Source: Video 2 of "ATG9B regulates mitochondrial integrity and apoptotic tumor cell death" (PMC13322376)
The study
The authors ask where ATG9B, a transmembrane lipid scramblase of the autophagy machinery, is located in human lung and liver tumour cells, which normally express very little of it, and what expressing tagged ATG9B does to the cells.

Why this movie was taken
It is the live-cell part of the localization work. Living H1299 human lung carcinoma cells were transfected with GFP-ATG9B (green, the ATG9B protein) and Hsp60-mCherry (red, a mitochondrial marker). A separate movie shows cells with GFP vector as the control. Imaging was by Airyscan confocal microscopy with a 63X oil objective at 37°C and 5% CO2, started 9 h after transfection, one frame every 10 min. Single panel, both colours merged. The printed clock runs from 23 to 60 hour, so this file appears to be a later part of the recording; whether the clock counts from transfection or from the start of imaging is not stated. Scale bar 10 µm.

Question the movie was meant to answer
Where is GFP-ATG9B relative to mitochondria over time, and do the mitochondria or the cells change?

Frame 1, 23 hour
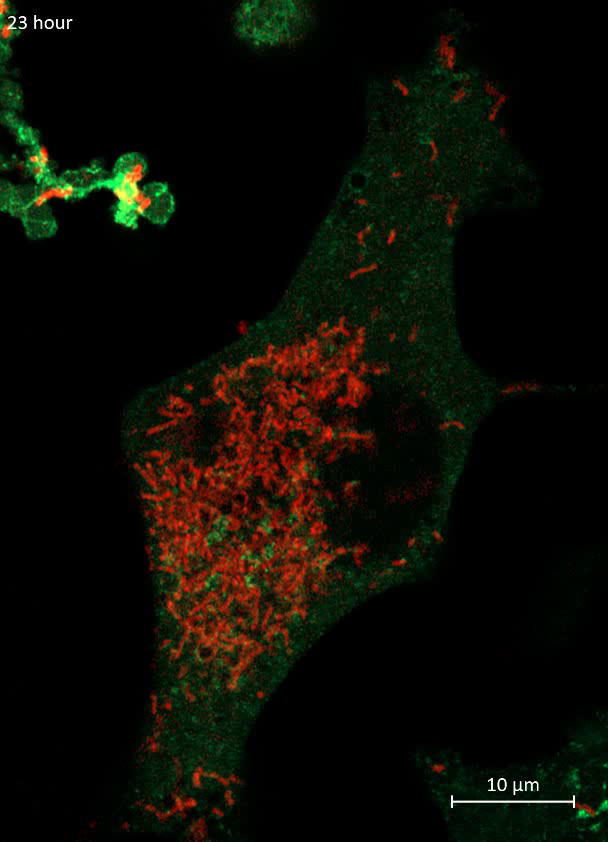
These H1299 lung carcinoma cells are making a protein they normally barely express. ATG9B has a better-known relative, ATG9A, which in other cells cycles on small vesicles between the trans-Golgi, endosomes and sites of autophagosome formation. There, scramblases of this family move phospholipids between the two leaflets of a membrane, letting it grow as ATG2 delivers lipid. Hsp60 is a mitochondrial matrix chaperone, so its mCherry tag outlines mitochondria. The movie tests whether ATG9B joins them, and whether they or the cells then change.

At 23 hours the central cell looks healthy: it is well spread, with long processes and a nucleus free of GFP-ATG9B. Its mitochondria form a dense crowd of short tubules beside the nucleus, with a few rings and scattered rods toward the cell ends. ATG9B is low, a fine-grained haze through the cytoplasm, plus a cluster of brighter puncta among the mitochondria but mostly distinct from them, probably Golgi or endosomal membrane.

A neighbour, seen only in part, expresses far more. Its process is beaded into rounded swellings whose edges carry ATG9B, and thick mitochondrial clumps partly overlap the brightest ATG9B. This could be blebbing from stress or death, and one frame cannot show that ATG9B caused it.

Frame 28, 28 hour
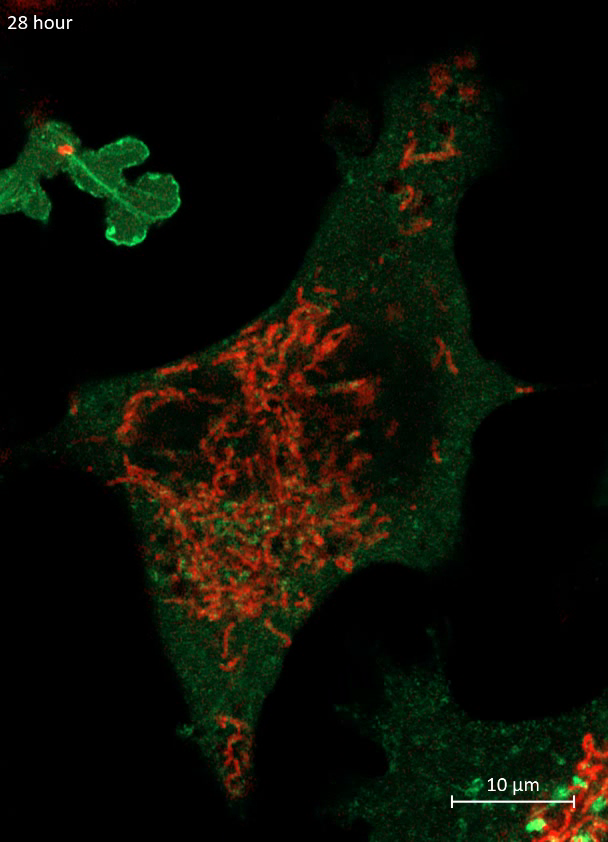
Over nearly five hours the low-expressing central cell stays viable and keeps its mitochondria dynamic, with most of its ATG9B still apart from them. Its mitochondrial crowd loosens: longer, curved tubules now run between and around two dark areas, probably a lobed nucleus or two nuclei. Ordinary motor transport and fusion could explain this, as could the cell's change of shape, since its lower process narrows to a taper. ATG9B puncta persist throughout in the same perinuclear area, interleaved with mitochondria. That fits a Golgi or endosomal pool; in HEK293A cells GFP-ATG9B lies mainly at the Golgi (PMC10936676). There is an exception: over one dark nuclear area, a few isolated rods carry ATG9B along their length from about 25 hours and still at 28 hours. Crowding cannot explain these, so a small pool on or beside mitochondria may already exist, unless both merely share a groove in the nucleus.

In the high expresser, the beads merge into smooth, broad lobes, with ATG9B along their rims, while its mitochondria become small globules and then nearly leave view. Rim ATG9B therefore does not need mitochondria nearby; it may lie at the plasma membrane. Merging blebs are likely, but death is unproven. Another neighbour extends into view, carrying large ATG9B bodies beside, and partly touching, clustered mitochondria.

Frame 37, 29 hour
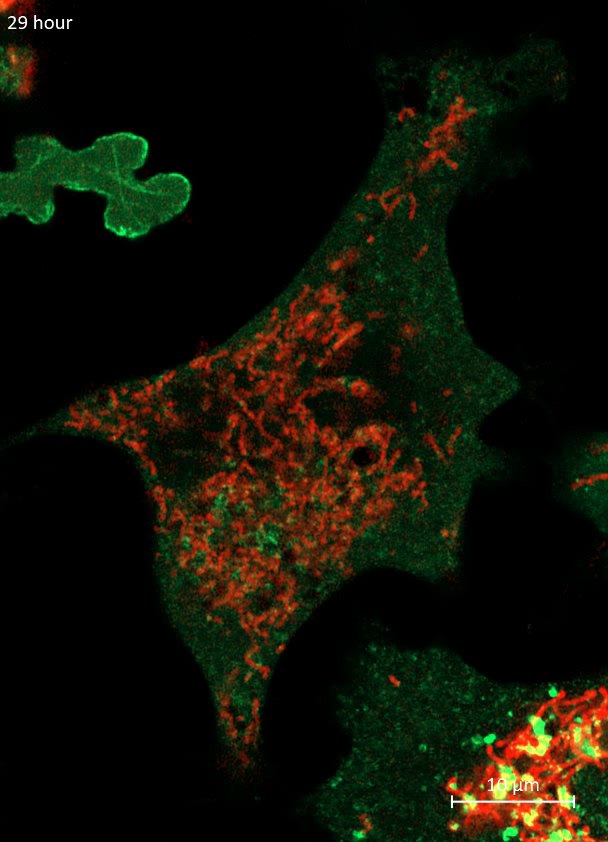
ATG9B meets mitochondria far more closely in the lower neighbour than in the central cell. As that neighbour moves into view, large ATG9B bodies sit among its long, still tubular mitochondria; some lie beside or at the tip of a tubule, while others merge with the Hsp60 signal. This could be contact, engulfment or ATG9B on mitochondrial membrane, although crowding in depth could mimic overlap. Higher expression may favour these bodies.

Both cells remain motile: the neighbour extends and withdraws a thin process, briefly carrying a mitochondrion, and the central cell pushes out and retracts a lobe. The central cell's mitochondria spread into its side process, probably by motor transport, while its ATG9B puncta stay perinuclear and mostly separate.

The high expresser's lobes largely hold their form for about an hour, and small mitochondria shift along the process before leaving view. That weakens my blebbing reading; blebs usually swell and retract within minutes, so these may be flat lamellar lobes of a living cell.

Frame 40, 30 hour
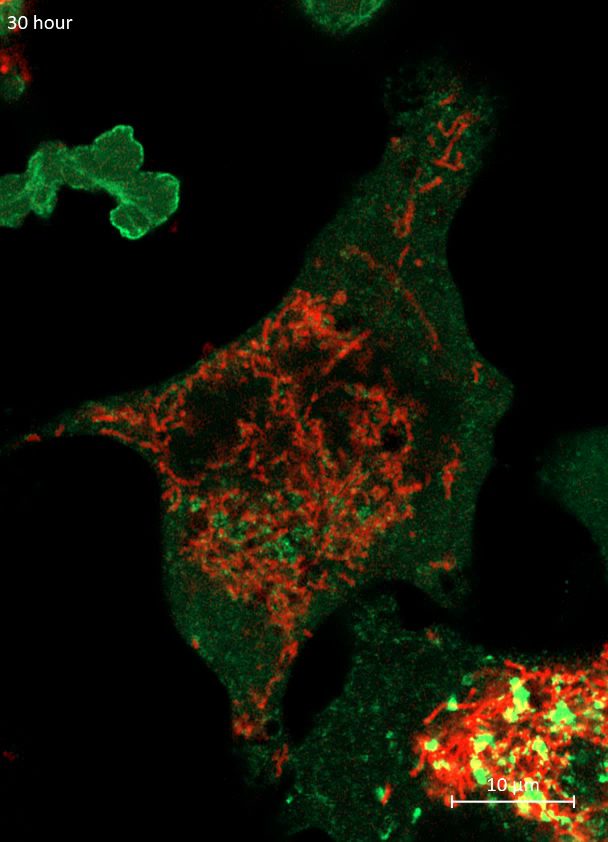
The lower neighbour crawls toward the central cell, and the two meet. Within about 10 minutes its advancing lamella reaches a thin corner of the central cell; its leading edge then ruffles into small lobes, and the central cell's lower process also ends against it. Large ATG9B bodies have not stopped this cell from migrating.

As its cell body follows, more large ATG9B bodies come into view, still packed among tubular mitochondria, with at least one on an outlying tubule. Their continued proximity while the whole crowd moves would fit physical contact, but two organelles carried in the same crowded region would look similar, so tethering is a guess.

The central cell redistributes mitochondria into both long processes, where longer tubules appear, probably drawn out along microtubules. Its ATG9B puncta remain perinuclear, again arguing against wholesale recruitment to mitochondria. The high expresser's lobes narrow and refold within tens of minutes, keeping ATG9B at their rims and along internal lines, perhaps membrane folds; they are more changeable than I described.

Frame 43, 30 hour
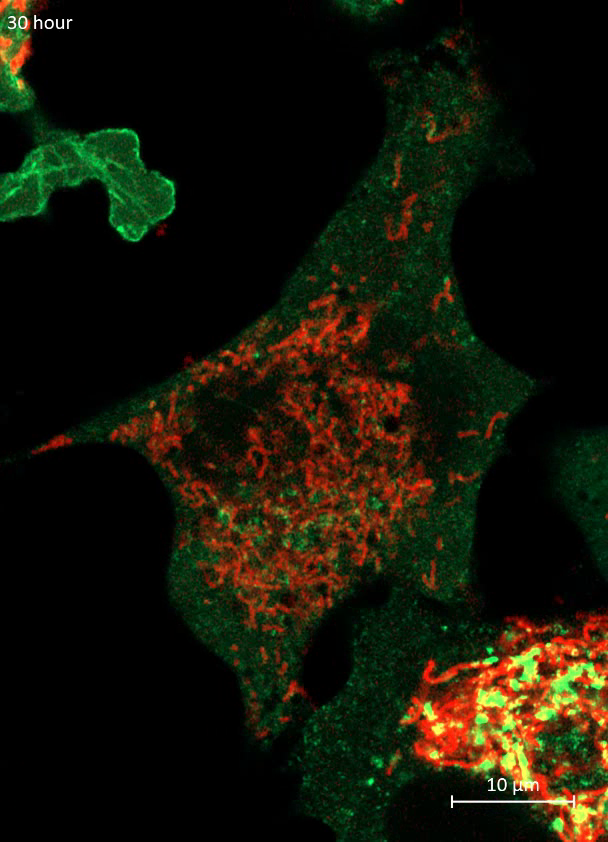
ATG9B bodies in the lower neighbour look less like separate blobs and more like irregular, joined masses threaded through the mitochondrial crowd. Clustering or fusion of ATG9B membranes could do this, but so could a new layer of the cell coming into focus as it moves. One long mitochondrion near the front bends into a hook over these 30 minutes while ATG9B bodies stay along its length or at its inner end. This supports close apposition without showing that ATG9B sits in the mitochondrial membrane. The mitochondria remain tubular, so ATG9B accumulation has not visibly fragmented them.

The cells' contact is dynamic: the neighbour's lamella presses broadly against the central cell, then a narrow gap partly reopens. The central cell's lower process lengthens, then retracts, perhaps in response to contact. Its perinuclear ATG9B puncta remain, though fainter. The high expresser's flattened lobes now show long, crossing ATG9B lines, most simply membrane folds, with no mitochondria beside them.

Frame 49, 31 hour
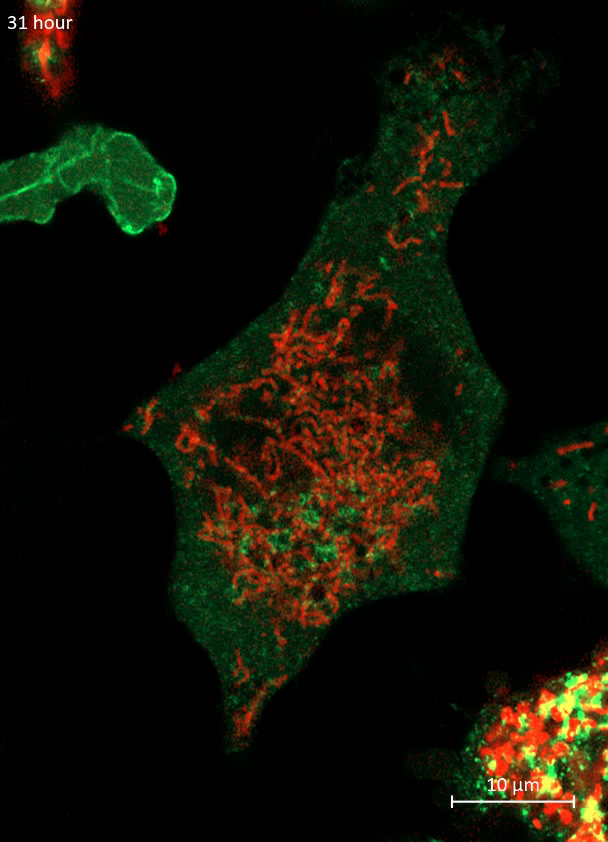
The lower neighbour suddenly lets go and contracts, and its mitochondria change form. For about 40 minutes its lamella stays spread beside the central cell, though gaps open along their contact, and its mitochondria stay tubular. Within the next 10 minutes the lamella breaks away, and much of the Hsp60 signal turns from tubules into globules and small rings while the cell body still largely holds its place. Ten minutes later the body has shrunk to a rounded, granular edge, its mitochondria are swollen-looking globules crowded with ATG9B, and faint round bodies lie outside it. My earlier observation that this cell's mitochondria stayed tubular therefore no longer holds.

Stress or early death would explain both changes. So would mitotic entry, when cells normally round up and fragment their mitochondria. Because the globules appear before the body rounds, tubules merely turned end-on are a weaker explanation. ATG9B bodies were abundant well before the collapse, so causation is possible but unproven.

The central cell remains spread after losing contact. It repeatedly extends and withdraws its side process, while its mitochondria stay tubular and its ATG9B stays clustered among them in small, partly ring-like structures. The high expresser's lobes keep refolding without collapsing.

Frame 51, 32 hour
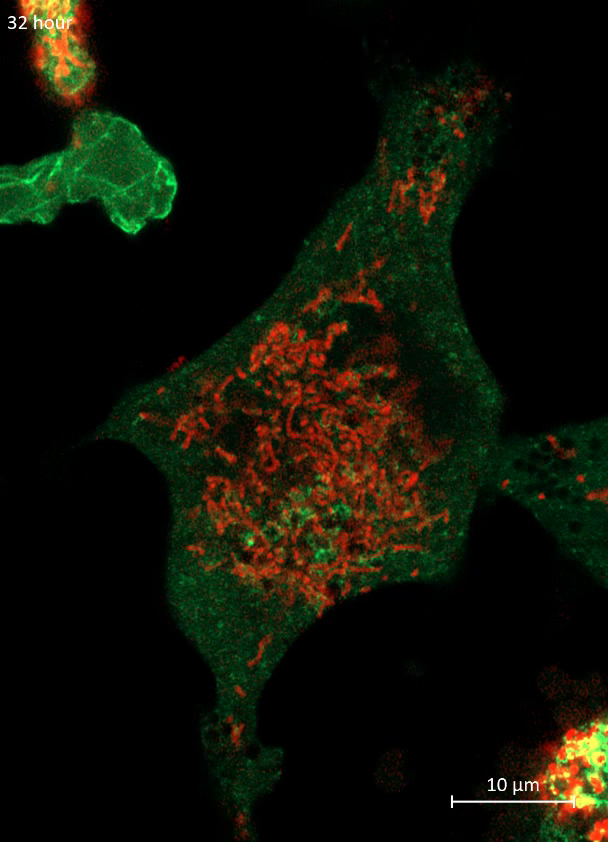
The contracted lower neighbour now looks more like a stressed or dying cell than one entering mitosis, though neither is proven. It withdraws further over about 20 minutes, and faint, rounded bodies gather outside its edge, with a weak, diffuse Hsp60 signal and little ATG9B. They are probably blebs, partly out of focus. Its mitochondria remain globular, some ring-like, and packed against or overlapping ATG9B, with no recovery of tubules.

The central cell remains viable and motile. Its upper process narrows as the ruffled end draws back, leaving short mitochondrial pieces near the tip, while in the last 10 minutes its lower process lengthens, puts out small side lobes and carries mitochondria along. Its ATG9B keeps to the same perinuclear cluster, so this redistribution does not bring the two together. A low-expressing neighbour containing dark vacuoles, perhaps endosomes or lipid droplets, meets its side.

Near the high expresser's lobes, another process pushes further into view, with ATG9B increasingly overlapping its crowded mitochondria; recruitment or a shift in focus could explain this.

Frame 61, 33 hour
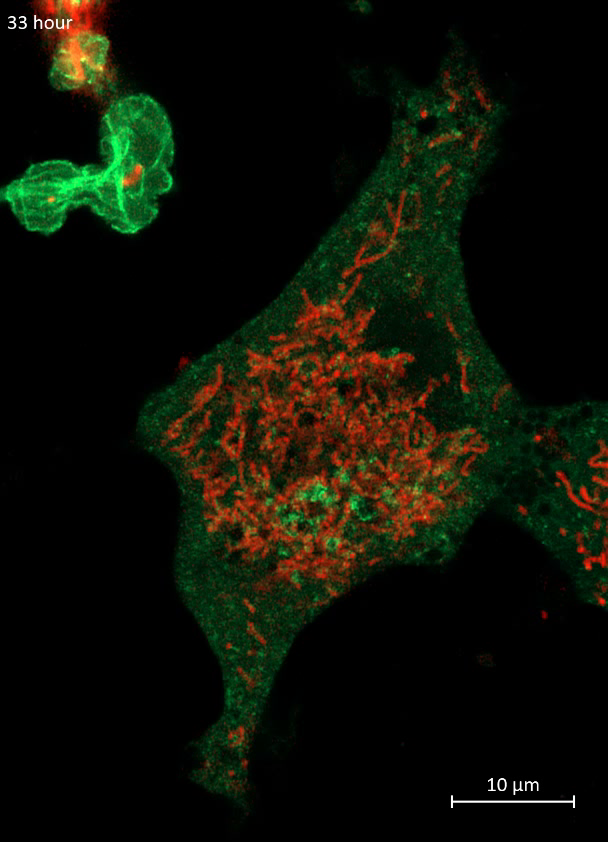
The central cell's ATG9B stays in its own compartment while it accumulates and the mitochondria around it rearrange. Its diffuse cytoplasmic ATG9B is now about 1.6 times the 23-hour level, so expression is probably rising. Over roughly 80 minutes its perinuclear puncta gather into brighter, partly ring-like patches, still interleaved with mitochondria rather than following their outlines; ATG9B is only about 1.2 times as bright on mitochondria as just beside them, slightly less than at the start. This fits Golgi or endosomal clustering, though a small focus shift could add to it. Longer tubules form in the upper process, by fusion or stretching along microtubules, and the side process blunts while the lower one shortens and spreads a ruffled end. This cell remains motile, with no sign of its former neighbour's collapse.

The contracted neighbour leaves view within about 30 minutes, so its fate stays unknown; the rounded bodies left behind now fade. The vacuolated low expresser advances while keeping contact, and its mitochondria are mostly tubular.

In the high expresser, ATG9B lines converge into thick strands as the lobes narrow, probably folded membrane, and a short mitochondrion appears beside them. The process above briefly meets these lobes, then ends in small ATG9B-rimmed lobes with blurred Hsp60, perhaps blebbing or moving out of focus.

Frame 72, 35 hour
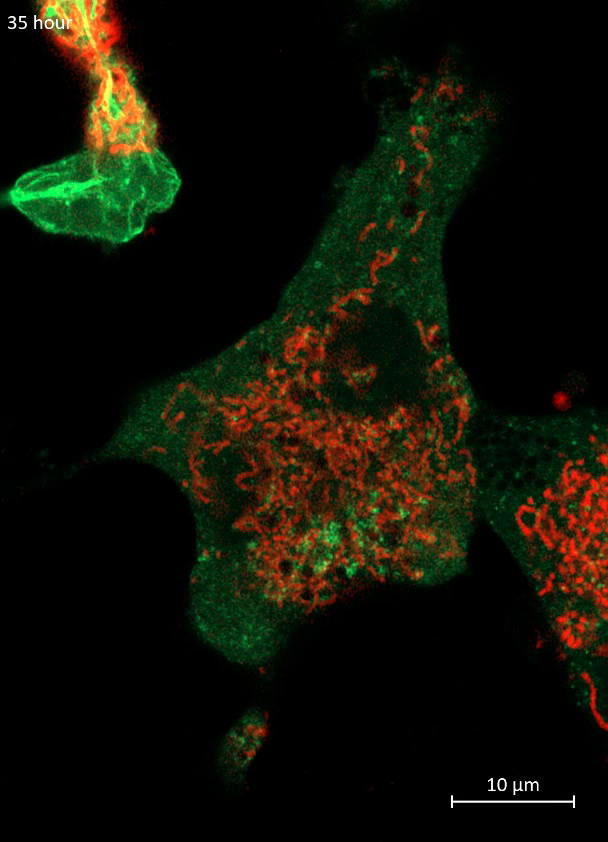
The central cell pulls in its lower process and nearly pinches off its tip. The process first thins to a narrow neck while mitochondria stay in the tip; within about 10 minutes the neck fades to a faint bridge, and the cell draws back into a smooth lobe almost free of mitochondria. The tip persists to the end of this interval, holding mitochondria and a little ATG9B, and a faint bridge still lies between it and the cell, so a thin tether, mostly out of focus, probably remains. Actomyosin contraction against a firmly attached end could draw out a migrating cell this way.

The cell's mitochondria also become shorter and more curled, notably in the upper process. Fission or relaxed tension could explain this; ATG9B remains in its perinuclear patches, so recruitment does not. The vacuolated low expresser advances and has short and ring-like mitochondria too, although a long tubule persists.

In the high expresser, the mitochondria-filled process advances and meets the lobes, which spread into one sheet. Its mitochondria are distinct again, crowded around bright ATG9B strands, which weakens my blebbing reading; process and lobes may belong to one cell.

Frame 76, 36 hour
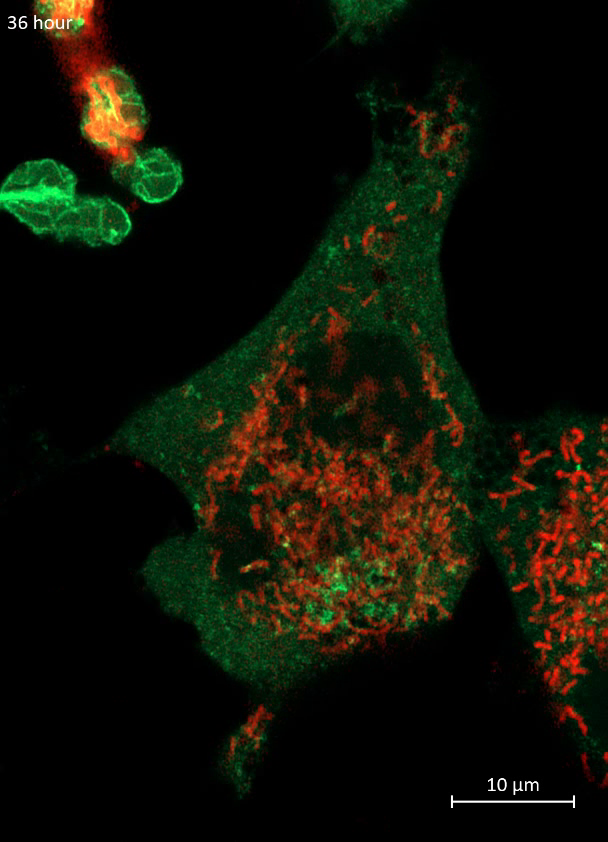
The high expresser's process becomes unstable again. Its ATG9B-lined sheet notches for about 30 minutes, then within the last 10 breaks up into rounded, smooth-edged lobes, and the mitochondria-filled part above also rounds up. This resembles the beading at 23 hours, so stress blebbing or cortical contraction is plausible again, though this cell has recovered its spread form before. ATG9B still lines the rims and internal strands of lobes without mitochondria.

The central cell did not lose its tip: within about 30 minutes the neck comes back into focus as a tapering bridge, and mitochondria stretch along it into the tip. A tether that persisted throughout best explains this. A new mitochondria-poor lobe spreads beside it, probably by actin-driven protrusion.

Central mitochondria leave the side process, and a few curve around ring-like ATG9B patches, which remain largely distinct. The vacuolated low expresser's mitochondria are mostly short rods, some entering its vacuole-rich corner; with so little ATG9B there, shortening need not reflect high expression.

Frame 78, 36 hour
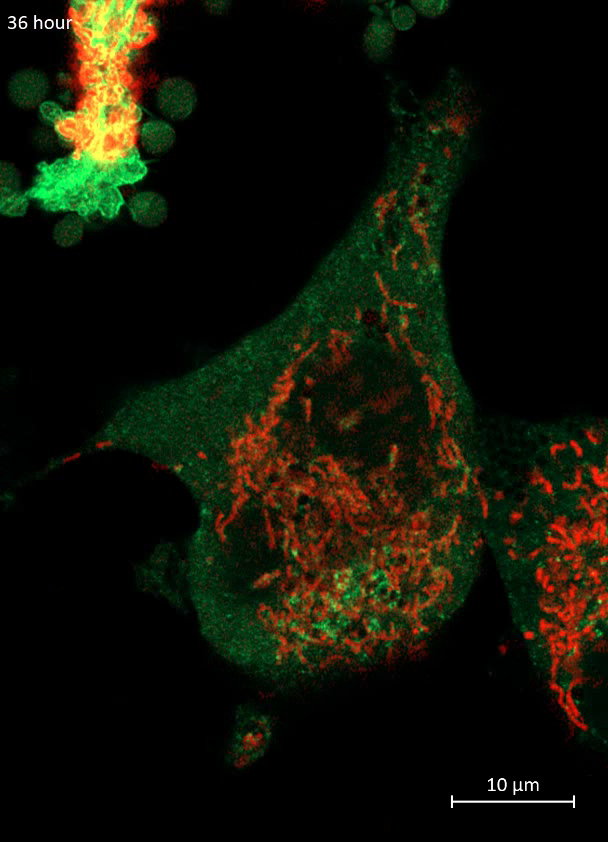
The high expresser now collapses in what looks like cell death. Over the first 10 minutes its ATG9B-lined lobes shrink and separate. Within the next 10 they give way to a crumpled ATG9B mass, the mitochondria pack into a dense column almost merged with ATG9B, and smooth spheres appear around it. These are probably large blebs, pushed out where the membrane has detached from its cortex. They hold weak, diffuse GFP and Hsp60 signal but mostly no ATG9B rim. That weakens my plasma-membrane reading of the lobes: the ATG9B lines there may be internal membrane, perhaps ER, lying beneath the surface. Compaction alone could raise the apparent overlap with mitochondria. The cause is unproven, and blebbing itself is not specific: a cell expressing GFP alone also blebs in the control movie.

Rounded bodies also replace the smooth edge of a weaker neighbour above, possibly more blebbing.

The central cell stays spread. It withdraws its new lobe, sends a mitochondrion along a thin side process, and forms longer tubules around its unchanged perinuclear ATG9B. Its tip draws into a rounded body with compacted mitochondria, linked to the cell only by faint Hsp60 traces.

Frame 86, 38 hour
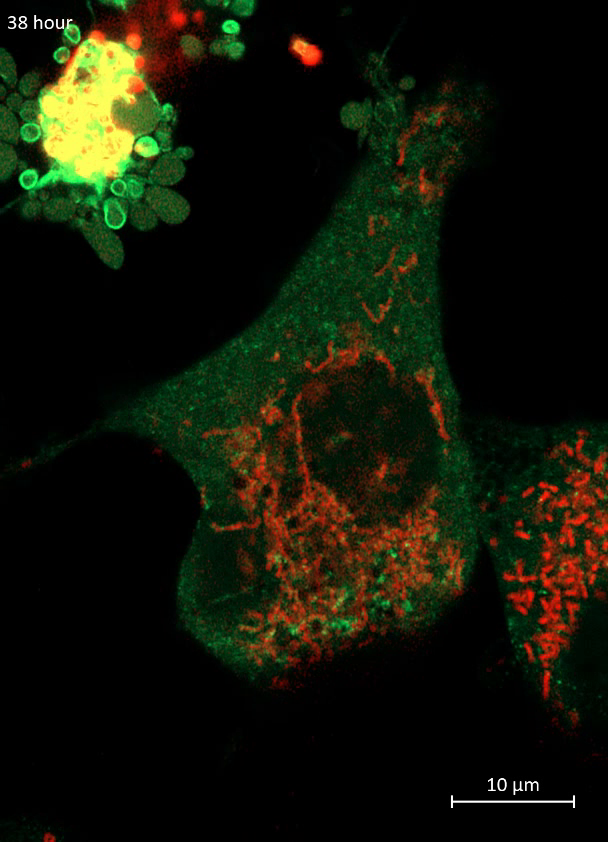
The high expresser moves deeper into what is probably death by apoptosis. Over roughly the first 50 minutes its remnant shortens and rounds into a ball, with ATG9B and Hsp60 packed so tightly, and so brightly, that overlap no longer tells us where ATG9B sits. A dim, round compartment then opens within it, perhaps a vacuole or a bleb seen from above. Blebs multiply, then mostly persist and elongate instead of retracting, suggesting that actomyosin no longer pulls them in. Several now have sharp ATG9B rims beside others without, so I overplayed the rimless blebs: plasma membrane is possible again, as is ER pushed into blebs. A mitochondria-rich fragment separates from the ball.

The central cell stays spread. Its tip shrinks to a faint trace within about an hour, with Hsp60 signal still linking it to the cell for the first half hour; its contents may have drained back through the tether, but rejoining is not seen. Mitochondria gather in its upper end as bleb-like bodies appear alongside, of uncertain origin. ATG9B disperses into smaller puncta, still perinuclear. The vacuolated low expresser's mitochondria become uniformly short rods, again despite little ATG9B.

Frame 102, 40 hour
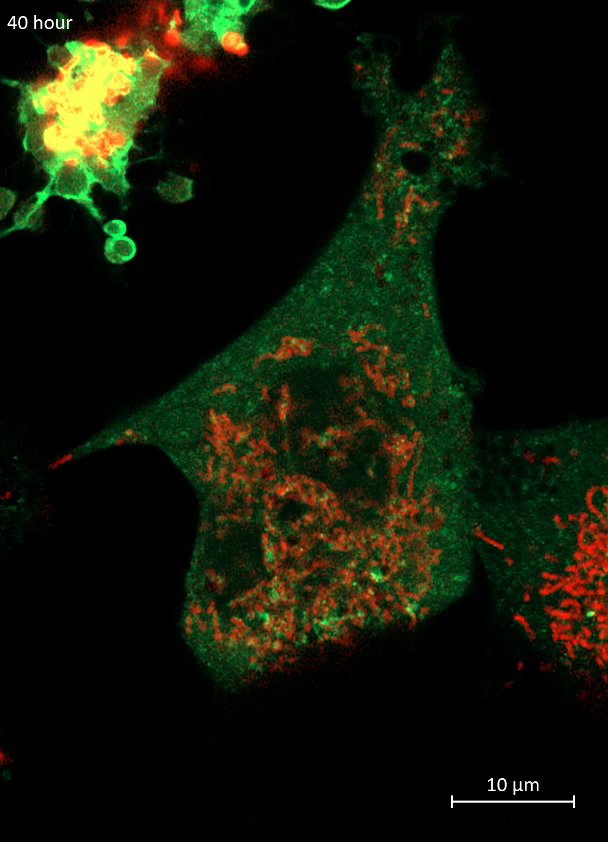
The dying high expresser loses most of its blebs over nearly three hours, as expected late in apoptosis, though death remains an inference. The large blebs without ATG9B rims go mostly first, while a rimmed pair persists on a strand. They may have detached, drifted out of focus or deflated, since the ball becomes angular and spiky, as if membrane were held by adhesion strands. ATG9B still overlaps Hsp60 in its compact core but also fills outer areas with little Hsp60, so it is not confined to mitochondria.

The vacuolated low expresser's mitochondria recover: short rods give way within about 20 minutes to longer, curved tubules, then a changing mix with rings and rods. Fusion probably contributes, so the earlier shortening was reversible rather than a step toward death.

The central cell stays viable, but its diffuse ATG9B is now nearly twice the 23-hour level while the vacuolated neighbour's holds steady. Its ATG9B puncta remain perinuclear, scattered among mitochondria, and over the upper dark nuclear area an isolated tubule carries ATG9B along its length, as rods did at 28 hours. The bodies beside its upper end vanish, and that end splits into ruffled lobes around a dark hole, perhaps a macropinosome or a gap between ruffles.

